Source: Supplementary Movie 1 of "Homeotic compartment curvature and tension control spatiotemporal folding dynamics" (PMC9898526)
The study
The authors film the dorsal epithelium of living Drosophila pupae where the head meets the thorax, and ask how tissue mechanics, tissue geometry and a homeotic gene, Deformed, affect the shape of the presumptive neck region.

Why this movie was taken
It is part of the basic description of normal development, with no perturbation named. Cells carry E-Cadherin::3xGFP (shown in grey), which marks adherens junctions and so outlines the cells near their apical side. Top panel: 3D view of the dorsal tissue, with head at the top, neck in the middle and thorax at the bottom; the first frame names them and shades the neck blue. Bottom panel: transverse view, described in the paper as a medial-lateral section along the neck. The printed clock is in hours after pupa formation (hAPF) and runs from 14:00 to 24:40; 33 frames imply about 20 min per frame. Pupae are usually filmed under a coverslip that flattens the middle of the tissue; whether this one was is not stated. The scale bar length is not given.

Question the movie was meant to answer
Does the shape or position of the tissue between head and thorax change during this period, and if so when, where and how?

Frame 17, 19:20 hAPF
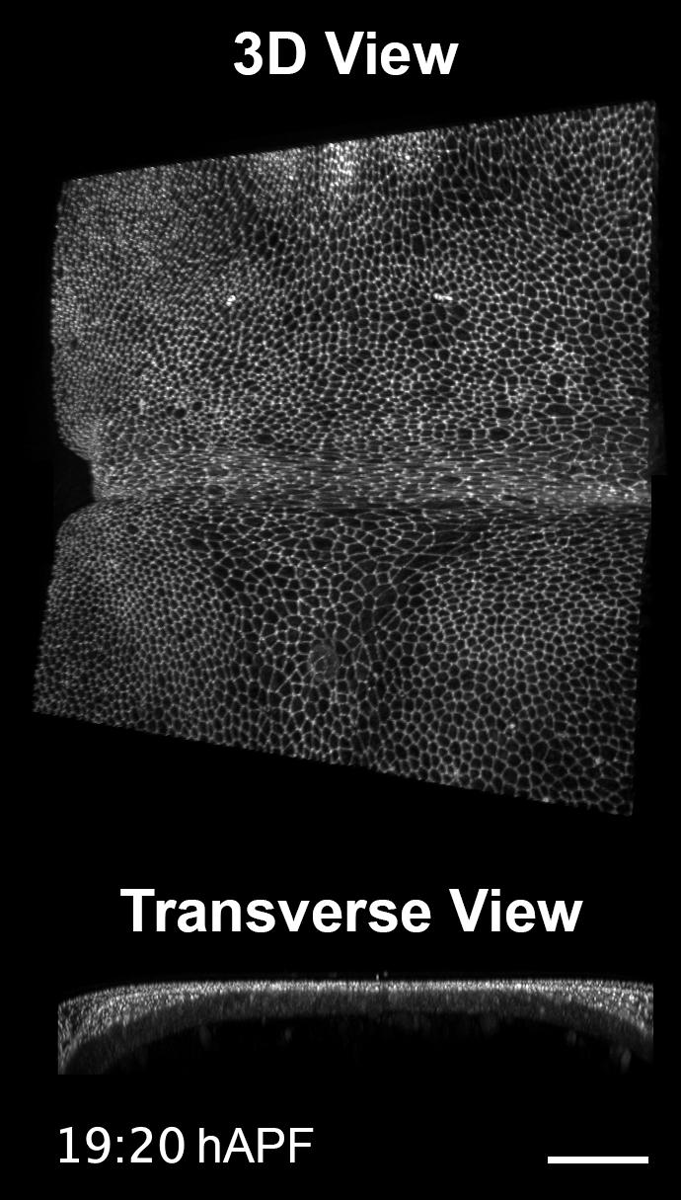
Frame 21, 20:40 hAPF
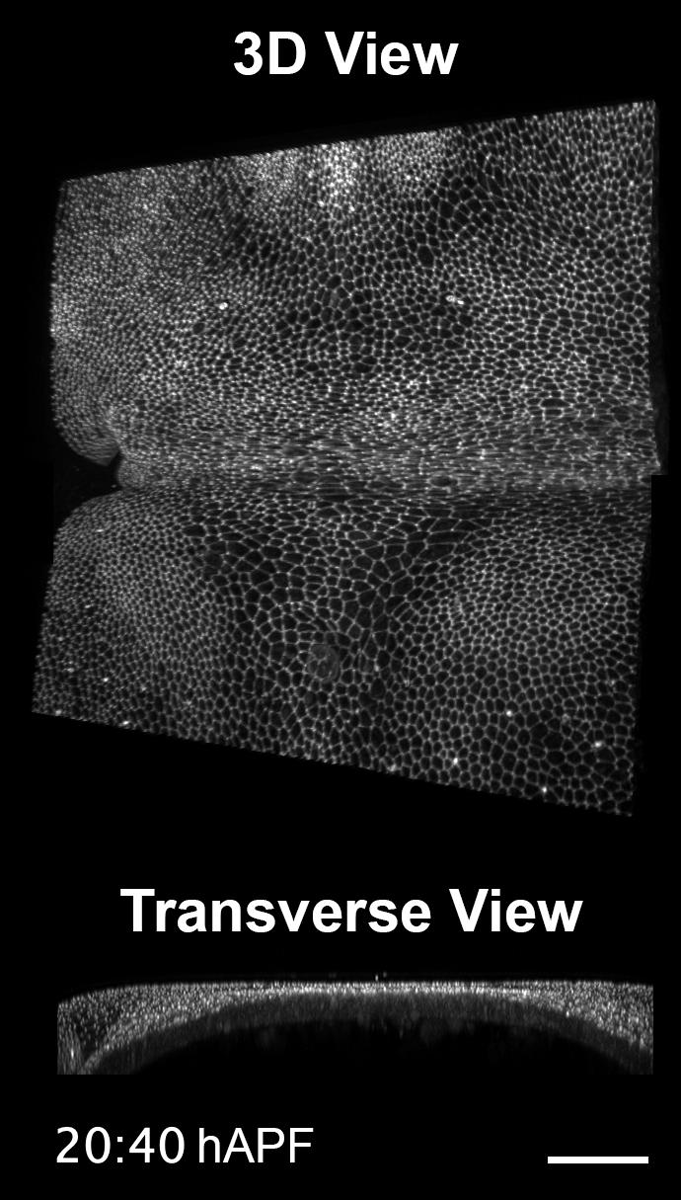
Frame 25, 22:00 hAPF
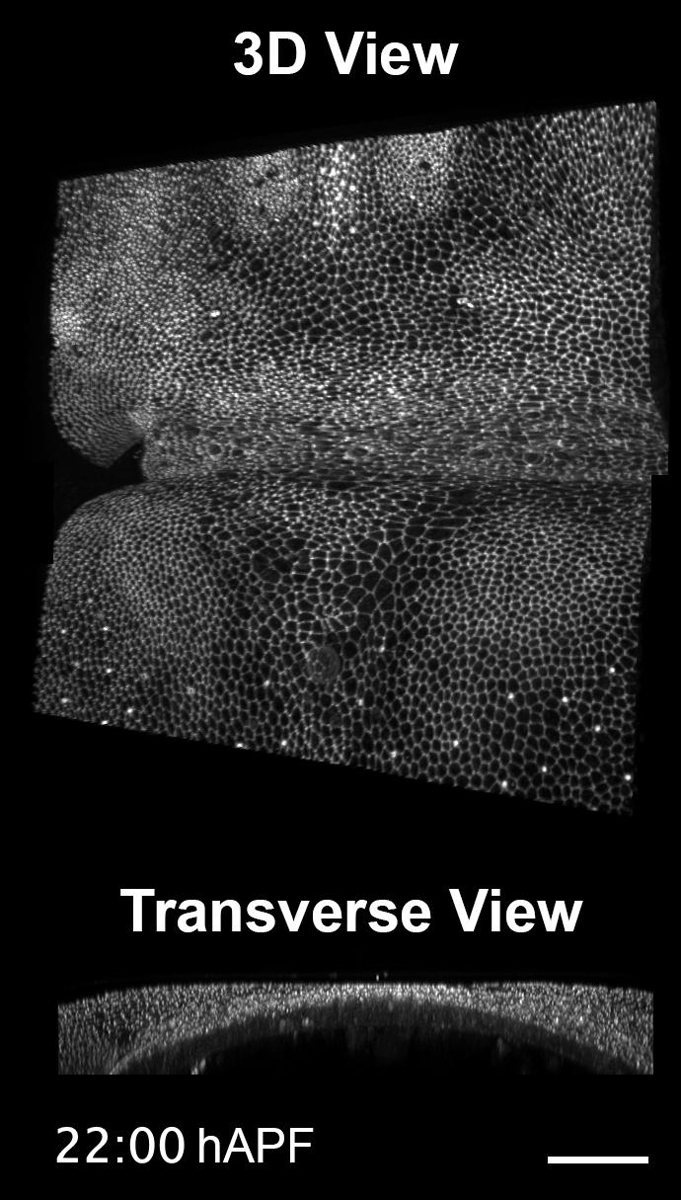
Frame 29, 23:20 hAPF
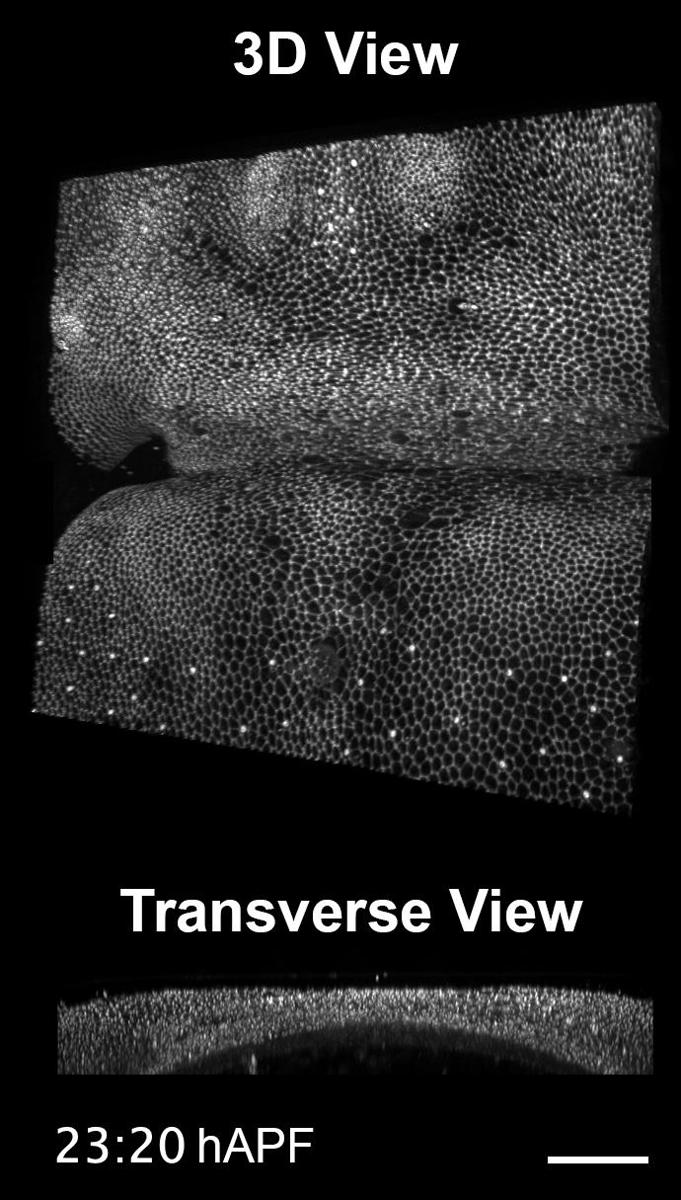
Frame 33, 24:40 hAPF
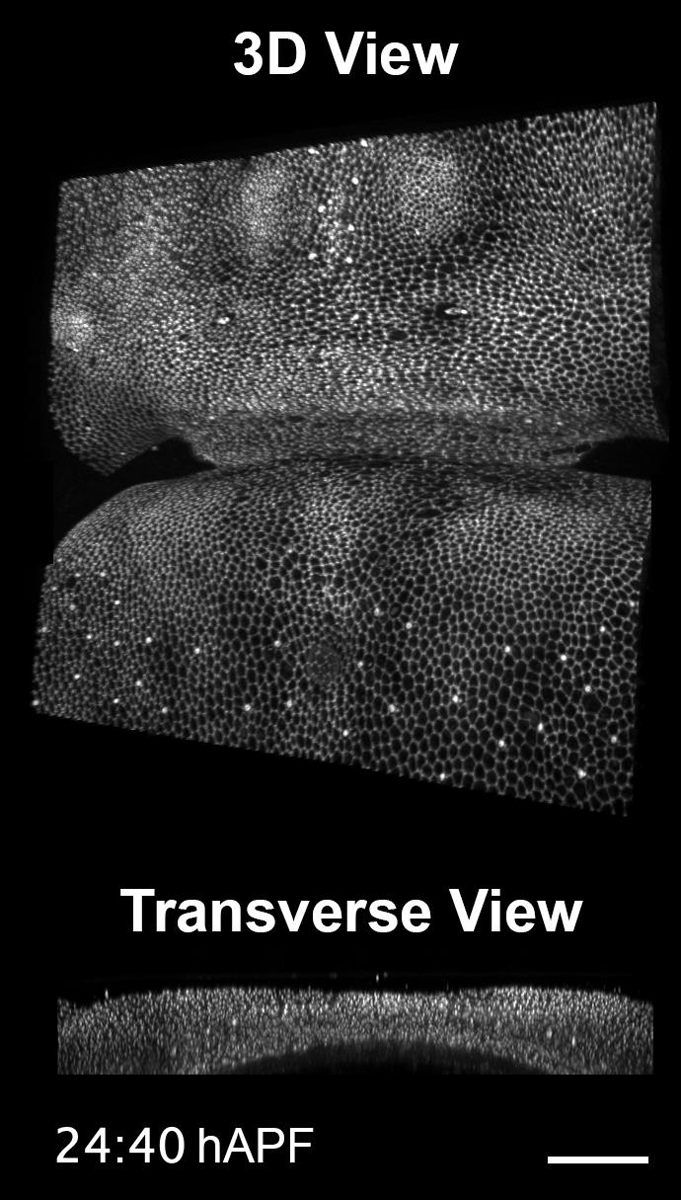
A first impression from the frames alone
A burst of large rounded cells in the neck while its midline is being folded inward. Seen: rounded, outsize cells are occasional in the neck before about 20:40 hAPF, scattered along it around 22:00-23:00, and rare by 24:40. The peak coincides with the spread of folding to the midline. Established: mitotic epithelial cells round up, and oriented division can relax stretched tissue; in some tissues rounding promotes invagination. Inference: neck division may be timed to or triggered by folding, either fluidising the strip or relieving stress while tension continues. It may also be only a developmental division wave that happens to coincide.

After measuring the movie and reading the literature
Neck cells probably divide while the neck folds
In one filmed fly pupa, scattered cells of the future neck briefly swell and round up, as dividing cells do, most often about 20:00-23:40 hours into pupal life, while the neck is folding inward; whether the two events are linked was not tested.

Whether these cells divide because the neck folds, or help it fold, could not be tested: there is no DNA marker, no blocked division and no blocked folding in the files. What can be said is what is seen and when.

The future neck is a strip of stretched cells that sinks inward between about 18 and 24 h. Large round cells do appear in it. In shuffled, unlabelled crops I made 16 sightings in 9 frames before 20:00, 73 in 12 frames from 20:00 to 23:40, and 8.5 in the last 3 frames. This is a broad rise in one animal, judged by one rater. Two automatic detectors did not confirm it: one marked ordinary cells, the other missed most of the cells called by eye. Part of the rise may be easier visibility as neighbours become compact.

Most of the cells are short-lived. Of 77 followed through tissue movement, 55 lasted one or two frames, 7 lasted longer and 15 were not picked up by the score. Swelling for 20-40 min is what dividing epithelial cells do; a dying neck cell in the paper shrinks over an hour. Mitosis is the best identity, about 85%. Against it, no daughter pair was clear in 12 enlarged sequences, and the Dfd nuclear stain is mixed: spread in some rounded cells at 21 h, compact under two at 18 h.

The second movie gives the same order in two stain sets: few rounded neck cells at 18 h, most at 21 h, almost none at 24 h. The other three movies cannot show the neck surface.

The nearest work I opened tracked divisions in the adjoining thorax and found waves near 16 and 23 h. The neck maximum falls at 23:00, but its rise starts earlier, and in Movie 2 the thorax is quiet at 21 h when the neck is busiest. So the neck may share that wave or keep its own timetable. Sightings lie along the whole strip, with no bias to the sides where bending starts. In flattened pupae folding still speeds up towards 24 h, when the cells become rarer. Tension is high in the same hours; that is only a coincidence in time.

The source text searched uses divisions only as a clock and does not discuss them in the neck. Figs. 3-5, 7 and 8 and most supplementary figures remain unopened, because no calls are left.

Verdict: a real sighting, probably ordinary division in the neck strip, a new place for a known kind of event, with its relation to folding untested.

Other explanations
1) Delamination or apoptosis: about 5%. The paper's example shrinks over 60 min (Supp. Fig. 6k), the opposite of swelling; but about 45 delaminations per control animal are reported (Supp. Fig. 6l), so a few may be mixed in. 
2) Visibility artefact, with constant mitotic rate seen more easily among compact cells: about 20% that it explains most of the rise. For: neither detector confirms the rise. Against: counts fall by 24:00 when cells are most compact, and Movie 2 shows the same order in 2 panels. 
3) Division triggered by tension or bending: about 10%. For: apical recoil reaches its plateau and basal recoil peaks at about 21-23 hAPF (Fig. 2c,d); the neck is later than the head in Movie 2. Against: no lateral-to-medial bias in the pooled sightings, though position was not tested frame by frame. 
4) Division helps drive folding: about 5%. Against: in flattened pupae deepening speeds up until about 24 hAPF (Figs. 1f, 6c) while sightings fall, and curvature times tension accounts for much of deepening (R2 0.81 and 0.83, Fig. 6e,j). Not tested directly. 
5) Sensory organ precursors: not excluded for individual cells.

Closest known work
PMC4811803 (opened, passages read), nearest: about 17,000 divisions tracked in the pupal notum at 14-28 hAPF, waves of oriented division about 16 and 23 hAPF; same stage, marker type and adjoining tissue. Left as new: only that rounded, probably mitotic cells become more frequent in the neck strip at 20:00-23:40 in this animal. PMC7423972 (opened, passages read): review citing Kondo and Hayashi 2013 on mitotic rounding and fly tracheal invagination; a function not shown here. PMC11419669 (opened, passages read): division axis follows tension in the pupal wing; axes not measurable here. Not opened, abstract only: PMC11058088, proliferation-driven compression in fly leg folds; PMC6381790, stress and division cueing in stretched Xenopus tissue.

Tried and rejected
Ring filter: marks ordinary cells; its neck count does not rise with the hand count. Watershed area/roundness: misses most hand-called neck cells, so its 0-4 per frame neither confirms nor refutes. Head and thorax tiles for blind counting: not counted, because large interphase cells cannot be separated from mitotic ones. Daughter pairs: none unambiguous in 12 enlarged sequences. Division axis: not measurable at 20 min intervals. Dfd dispersal as proof of mitosis: mixed, some cells against.

